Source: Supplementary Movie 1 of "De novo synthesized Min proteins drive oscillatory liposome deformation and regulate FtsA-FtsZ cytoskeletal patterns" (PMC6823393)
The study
The authors make E. coli Min proteins from their genes in the PURE system, a cell-free transcription-translation mix built from defined components, and test how the proteins behave on flat supported lipid bilayers and inside liposomes, and together with the division proteins FtsA and FtsZ.

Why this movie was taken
It is the basic activity test on a flat membrane; no cells are present. The minD gene and a sequence-optimised minE gene were expressed together for 3 h at 37 °C with DnaK chaperone mix. The solution, with 2.5 mM added ATP and a trace (100 nM) of purified eGFP-MinD, was placed on a DOPC/DOPG bilayer and imaged by spinning disk fluorescence microscopy at 37 °C. The grey signal is eGFP-MinD, the reporter for MinD; MinE is not labelled. Three recordings play one after another in a single panel. Scale bar 10 µm. The frame interval is not stated and no clock is printed; many file frames are repeats.

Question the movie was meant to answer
How is the eGFP-MinD signal distributed on the membrane, and does it change over time?

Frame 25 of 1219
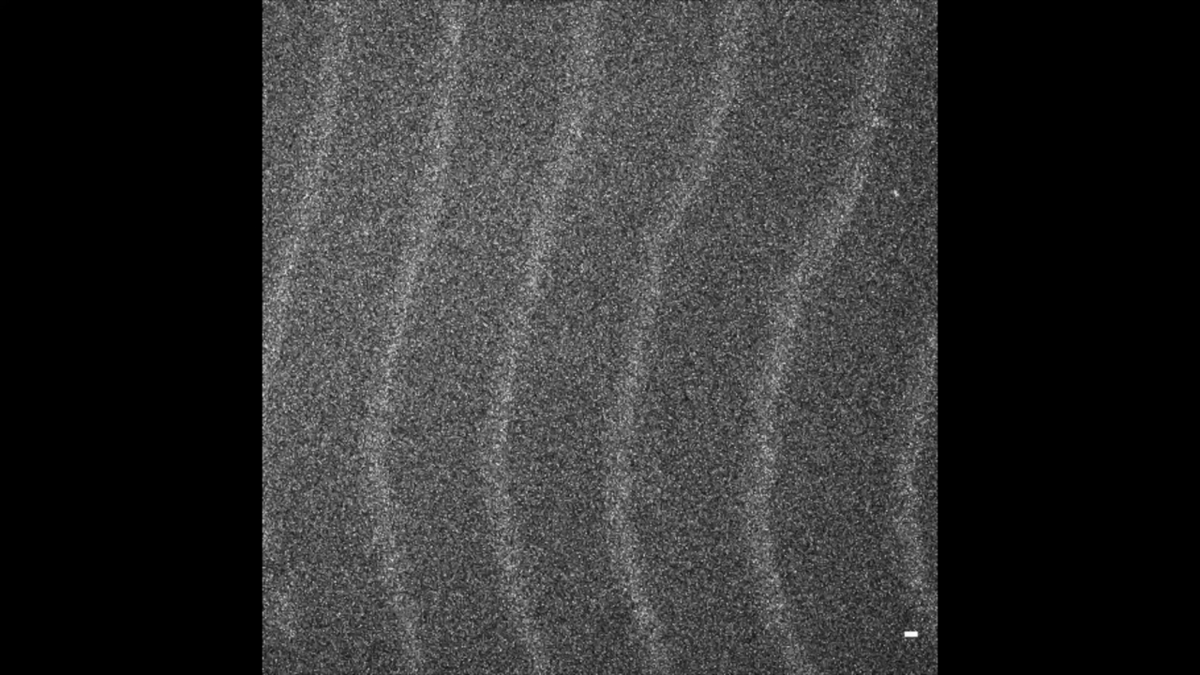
The system is the core of the E. coli Min oscillator, rebuilt without cells: MinD and MinE made from their genes, ATP as fuel, and a flat DOPC/DOPG bilayer whose anionic DOPG stands in for the charged lipids of the inner membrane. From other work, MinD-ATP dimerises, inserts its amphipathic C-terminal helices into the membrane and recruits more MinD. MinE then binds the membrane-bound MinD, triggers ATP hydrolysis and releases it; MinD must exchange ADP for ATP in solution before rebinding. In the cell this cycle drives pole-to-pole oscillation, which keeps the division inhibitor MinC away from midcell. The test here is whether the synthesised proteins sustain that cycle on an open membrane.

MinD is already unevenly distributed: the eGFP-MinD trace is enriched in gently curved, roughly parallel bands, separated by membrane with much less signal. The bands repeat about every 90 to 110 µm, far longer than an E. coli cell, and keep their order across the whole field, so attachment and release are probably coordinated over long distances. The faint, grainy contrast fits a sparse tracer among mostly unlabelled MinD. The pattern suggests waves, but one frame cannot show whether the bands travel, or in which direction; unlabelled MinE's position remains unseen.

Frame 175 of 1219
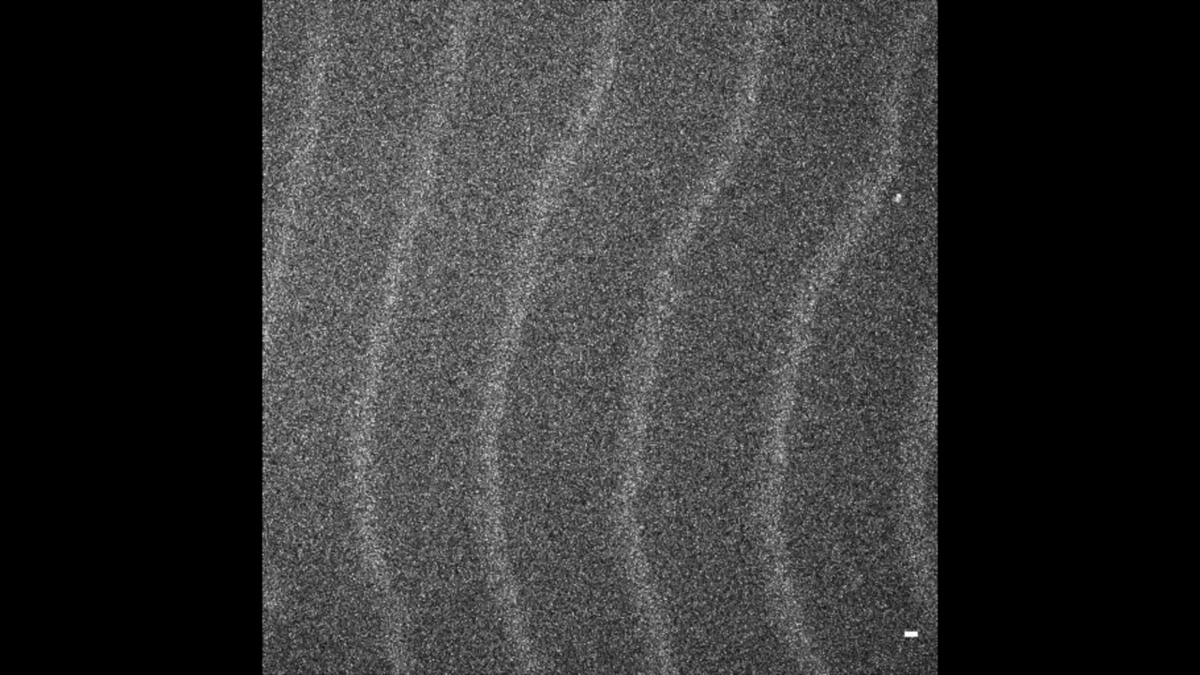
The bilayer now carries travelling waves of MinD attachment and release, so the synthesised proteins are cycling rather than forming fixed stripes. The bands move steadily toward their convex side, roughly 30 to 35 µm per 25 file frames. Others leave ahead as new ones enter behind, and about two wave spacings pass by frame 175, so the end points look deceptively alike. A small bright speck, probably an aggregate, stays put as waves cross it, which argues against sample drift.

MinD probably binds and recruits more MinD at each front, while MinE strips it off at the rear, as in purified Min systems. The band is then a moving zone of occupancy; individual molecules need not travel with it.

Band contrast holds, suggesting that ATP and nucleotide exchange still support the cycle. Gaps ahead now reach about 108 µm because the wider-spaced waves that followed have moved forward: a pair 111 µm apart at frame 25 is still about 109 µm apart two waves later. Each wave thus keeps the timing it was launched with, rather than being respaced locally. Absolute speed is unknown without a frame interval.

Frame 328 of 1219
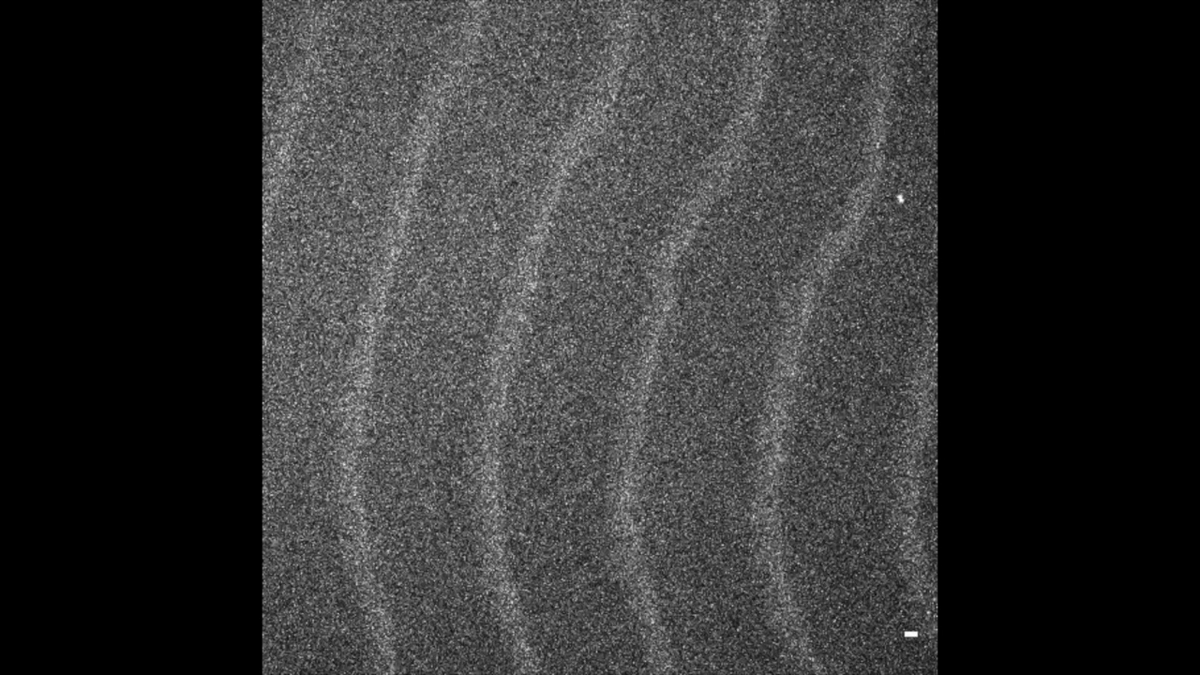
The MinDE cycle is running at a steady rate. About two more wave spacings pass toward the convex side, so each patch of membrane is loaded with MinD and cleared once per roughly 76 file frames, the same pace as before; locally the interval ranges from about 72 near the leading edge of the field to 80 along the upper middle. The holding period and band contrast give no sign that ATP or active MinE is running short.

The bands have the shape expected of a moving attachment zone. Averaged over many crossings, MinD rises over about 20 µm at the front but falls over only about 10 µm at the rear. That fits gradual recruitment of MinD followed by abrupt release, probably as MinE builds up on it.

The wavefronts are slowly changing shape. At matching phases, the upper part of the rearmost wave now lies some 10 to 15 µm further forward, so the lagging membrane there is catching up. The lower leading waves are now about 105 µm apart, but only because later, wider-spaced waves have moved into their place; the spacing travels with each pair. A slight forward bulge recurs at the same site on successive waves, possibly marking a bilayer irregularity or an inherited kink.

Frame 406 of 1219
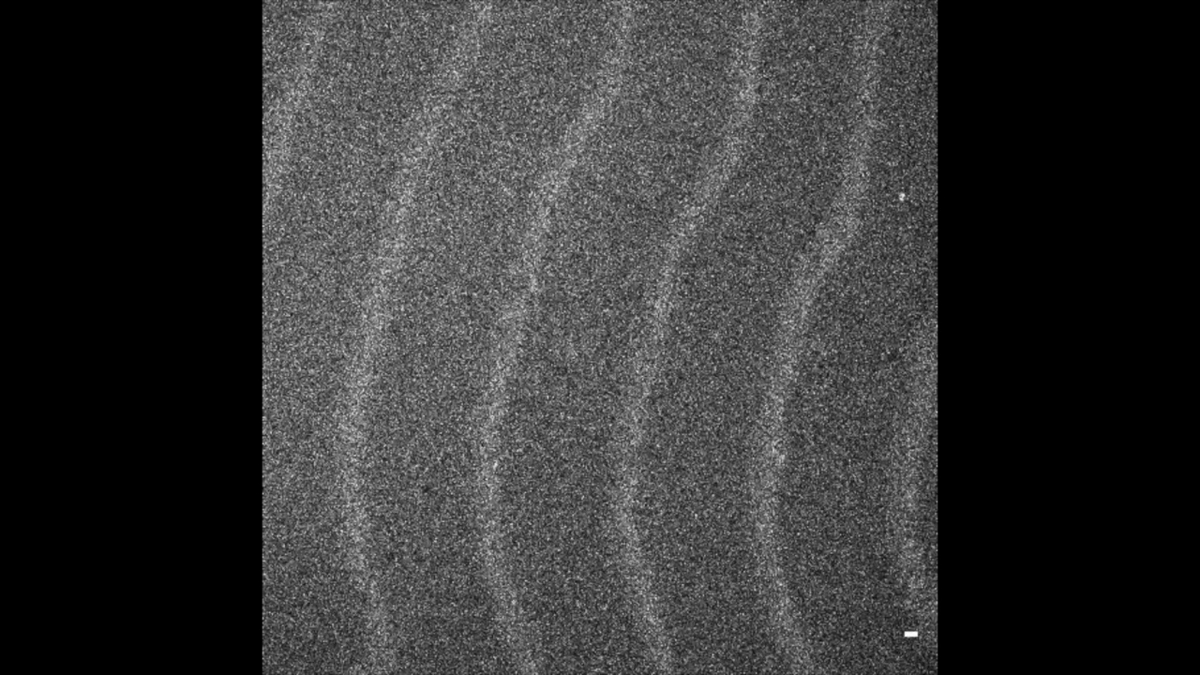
The MinDE cycle completes one more turn in about 77 file frames. Each MinD wave advances roughly 105 µm, to almost the position its predecessor held, so pace, spacing along the lower crests and band contrast are all unchanged within the noise. That again gives no sign that ATP or active MinE is becoming limiting.

What does change is the shape of the fronts. Compared at matching phase, the lagging upper parts of the two rearmost waves lie a further 5 to 10 µm forward, while their lower crests barely differ, so the bend in the rearmost wave is easing. Lagging membrane is therefore coming back into step, probably because MinD and MinE diffusing from neighbouring active regions bring its attachment forward. A slight change in timing upstream, outside the field, could give the same result. The upper spacings travel with the waves, so each wave largely inherits the timing set behind it.

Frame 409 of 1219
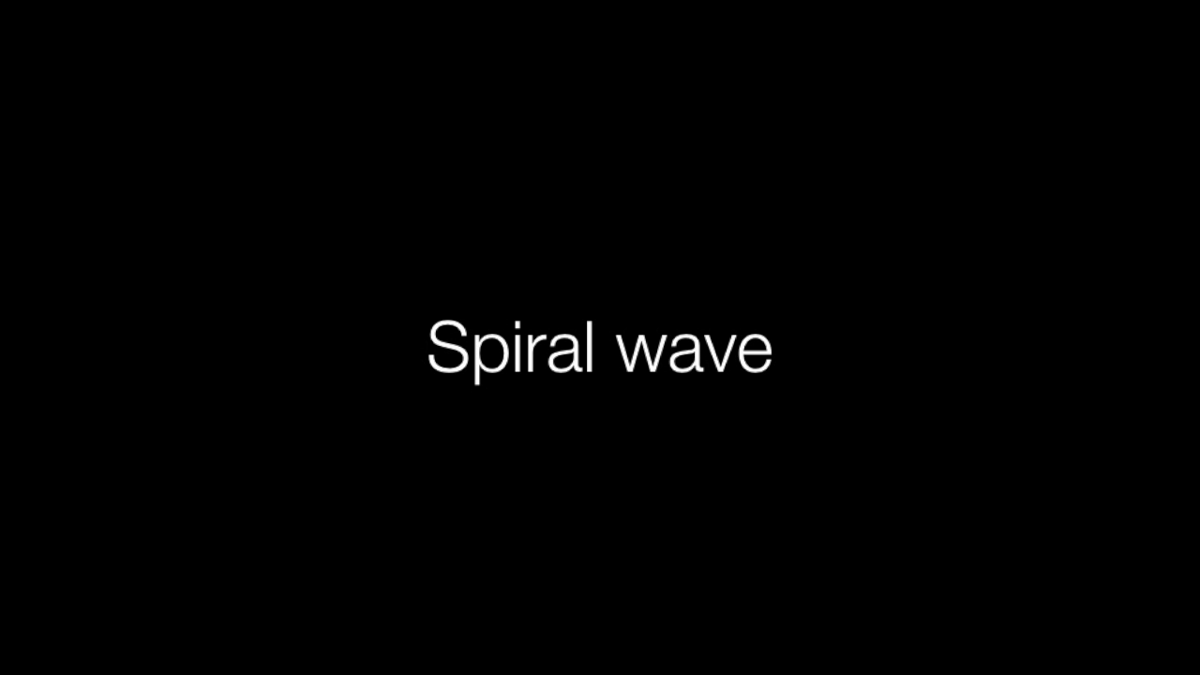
No MinD dynamics can be read here: the first recording has ended with its waves still travelling at full contrast, and a title card announces the next as a "Spiral wave". The lost signal is an edit, not MinD leaving the membrane, and the new recording need not continue the same region or time.

The label is the authors' reading, still to be tested. In purified Min systems, and excitable or oscillatory media generally, a spiral forms when a wave has a free end. Membrane near that end passes through MinD attachment and MinE-driven release in rotating order, so the tip circles a core and sends out successive arms without an outside pacemaker. If so, the same MinDE chemistry would be giving a different geometry, probably set by how the waves started or broke. The curved bands seen earlier could even be distant arms of such a spiral, but their source lay outside the field.

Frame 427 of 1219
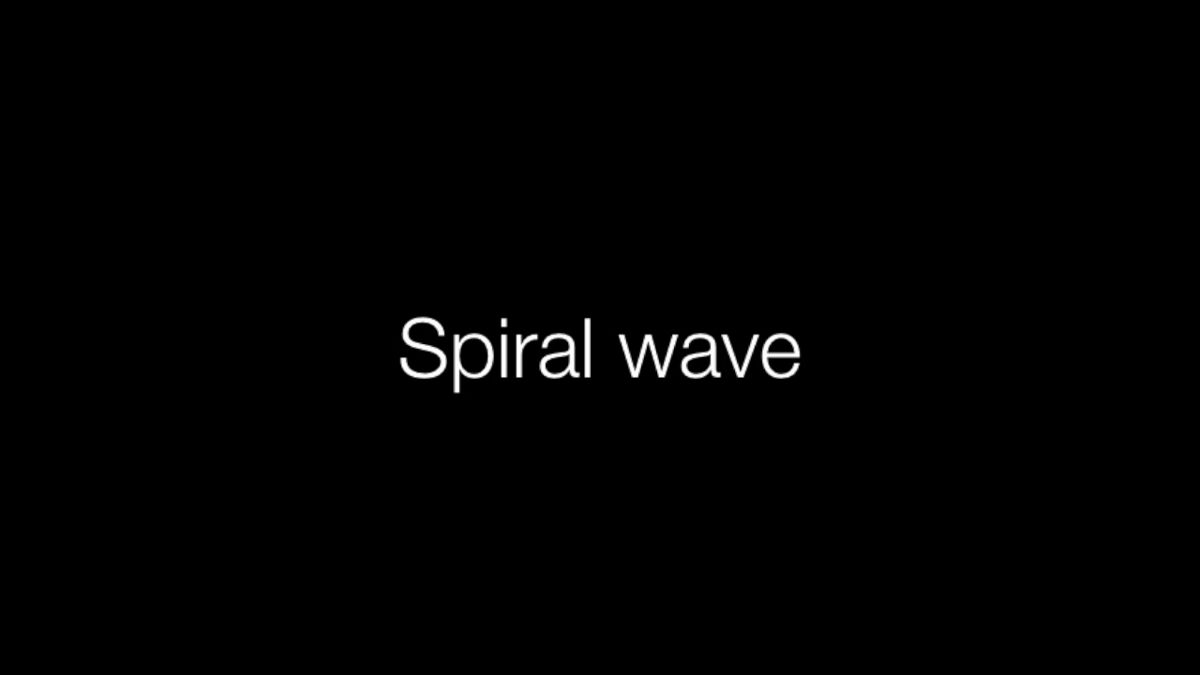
The MinDE system is still out of view: only the title card is shown throughout this interval, so nothing can be learned here about MinD binding or release. These file frames do not count as reaction time, and the roughly 76 to 78 file-frame cycle of the first recording cannot be carried across the cut to predict the wave phase in the next one.

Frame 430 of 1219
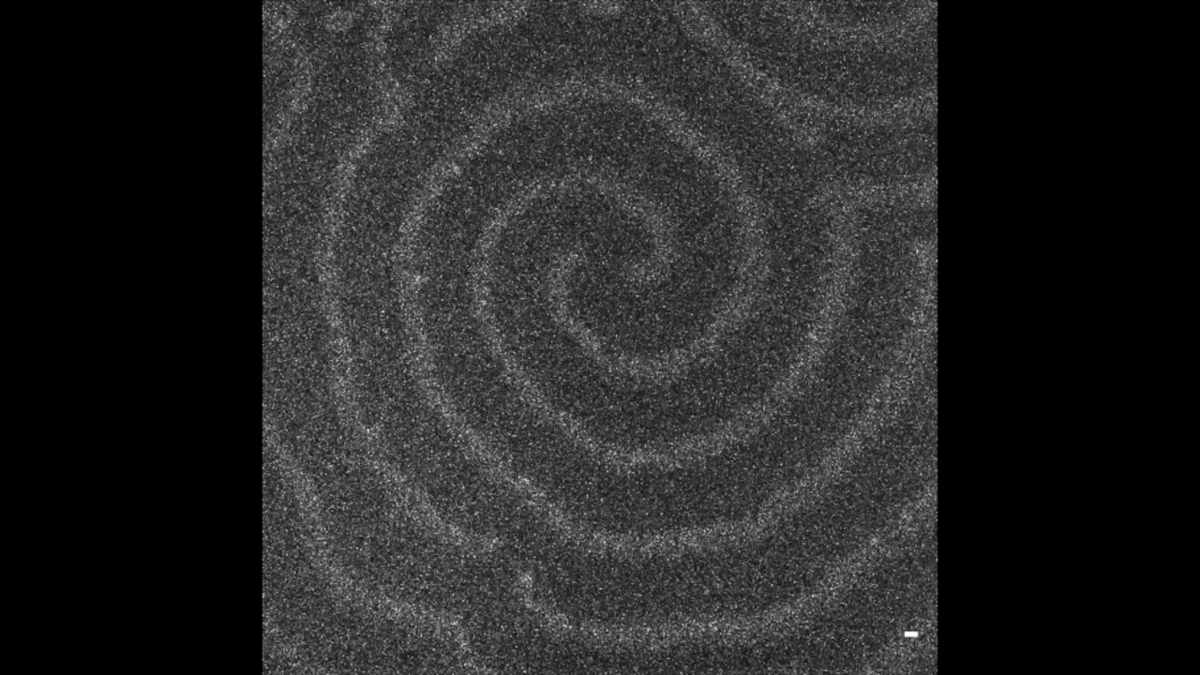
The MinDE system here has organised MinD attachment around a central region, supporting the authors' spiral label. Two eGFP-MinD arms wind outward in the same sense, their inner ends roughly 50 µm apart, so this looks like a two-armed spiral rather than the single-tip form I described earlier. Successive arms lie about 60 to 70 µm apart, closer than in the first recording. That may reflect a difference in pacing or in MinD and MinE levels between regions or samples.

The inner ends are probably where membrane cycles through attachment and MinE-driven release in rotating order, letting the pattern renew itself without an outside pacemaker. Farther out, the arms meet differently curved fronts at cusps and one arm is broken. These are probably boundaries with neighbouring wave sources, where waves tend to extinguish each other because the membrane behind each is not yet ready to reload.

Rotation and outward travel still need later frames.

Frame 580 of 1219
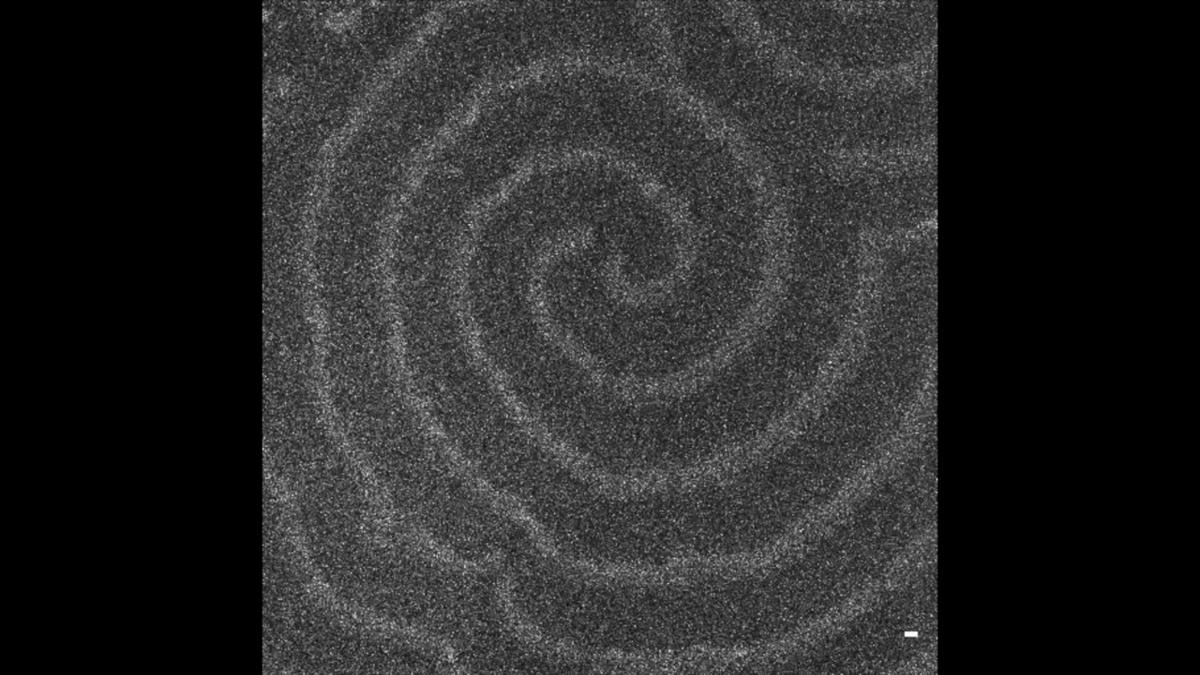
The MinDE spiral turns clockwise and sends MinD waves outward, so attachment and MinE-driven release are cycling around the centre. About 3.3 arm spacings pass, and each patch of membrane loads and clears once per 45 file frames, at a pace close to the first recording's per file frame. Fronts run slower and closer together toward the left than below, perhaps reflecting local differences in wave speed.

At the core, the two arms swap tips. Once per wave, one arm's hooked tip separates as a small MinD patch and joins the end of the other arm, leaving its old arm with a fresh free end. Probably MinE clears the membrane behind the hook while MinD loads between the patch and the other arm. The two tip sites barely move and stay about 25 to 30 µm apart, well under one arm spacing.

Successive arms break at the same lower-left site and rejoin farther out as a step, so the phase mismatch there stays in place. The upper-right domain cycles slightly faster, about once per 42, and the cusps between the two creep some 10 to 15 µm toward the spiral, as when a faster source gains ground. Band contrast holds, giving no sign of ATP running short.

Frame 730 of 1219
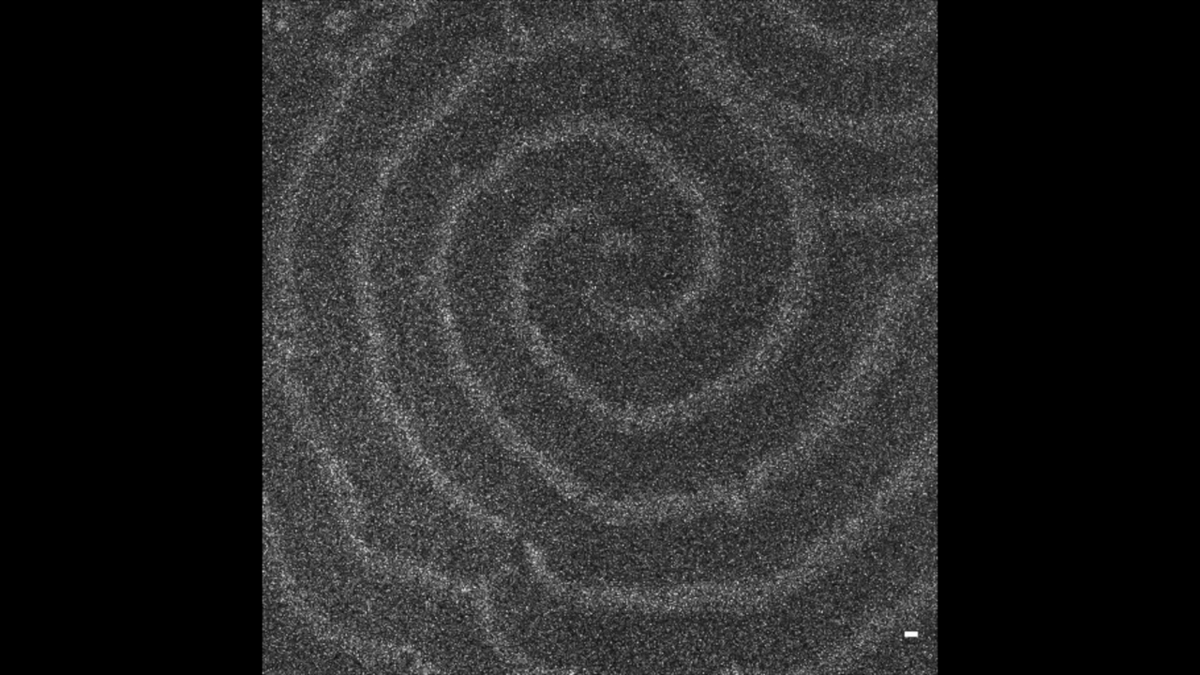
The MinDE spiral keeps itself going: a further 3.3 arm spacings pass outward, one per 45 file frames, with handedness, spacing and band contrast little changed. The core's chemistry therefore still sets a steady pace, with no sign of fuel or MinE limitation.

The exchange of arm tips at the core repeats with every wave, and frame 730 catches it midway. The faint MinD patch between the arms is the hooked tip of one arm, just cut off from it and about to join the other. Each tip thus keeps circling while the arm attached to it changes, probably because MinE clears the older part of the hook as fresh membrane ahead of the tip loads MinD. The two tip sites stay about 25 to 30 µm apart.

At the lower-left defect, an arm is kinked but continuous just inside the site, and split at or beyond it. Each arm breaks as the next one arrives, because the membrane on either side reloads MinD at a different phase. The site hardly moves, so this mismatch is handed from arm to arm or pinned by a bilayer irregularity. At the upper right the faster neighbouring domain keeps gaining ground, its nearest cusp moving a further 15 to 25 µm.

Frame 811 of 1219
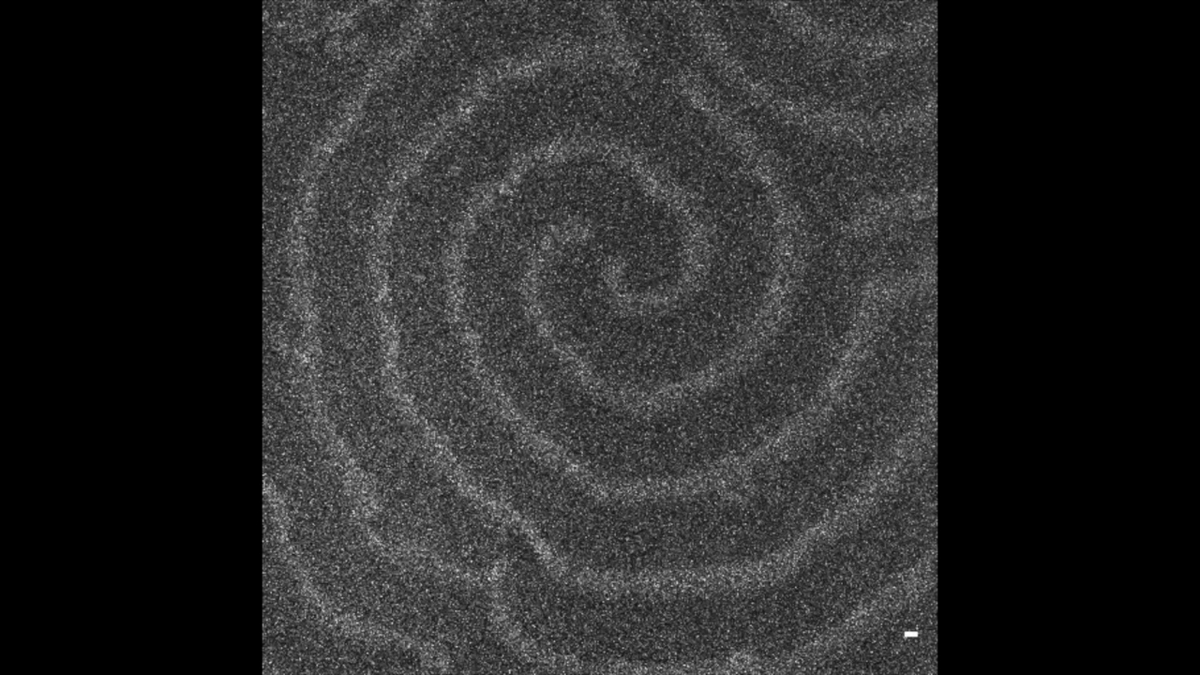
Each MinDE wave is launched outward from the core: the MinD crests below the centre advance steadily while the two arm ends turn clockwise. About 1.8 spacings pass, one per roughly 45 file frames. With two arms, each crest needs only half a turn, so the two-armed pattern as a whole rotates once per about 90.

The faint patch seen between the arms joins the upper arm as its new hooked tip by about frame 736, while the arm it came from is left with a fresh end. The same hand-over happens again about one wave later, near 775 to 781. The ends therefore never settle into one continuous arm, but they exchange tips every half turn. Probably the two tips are too close for either arm to turn without running into membrane the other has just changed.

At the lower-left defect, one arm arrives continuous, kinks, then splits, and the next again arrives whole; farther out the ends meet again in a step. Probably MinD and MinE diffusing from both sides reload the gap, although the phase mismatch remains. Band contrast is steady, with no sign of failing fuel.

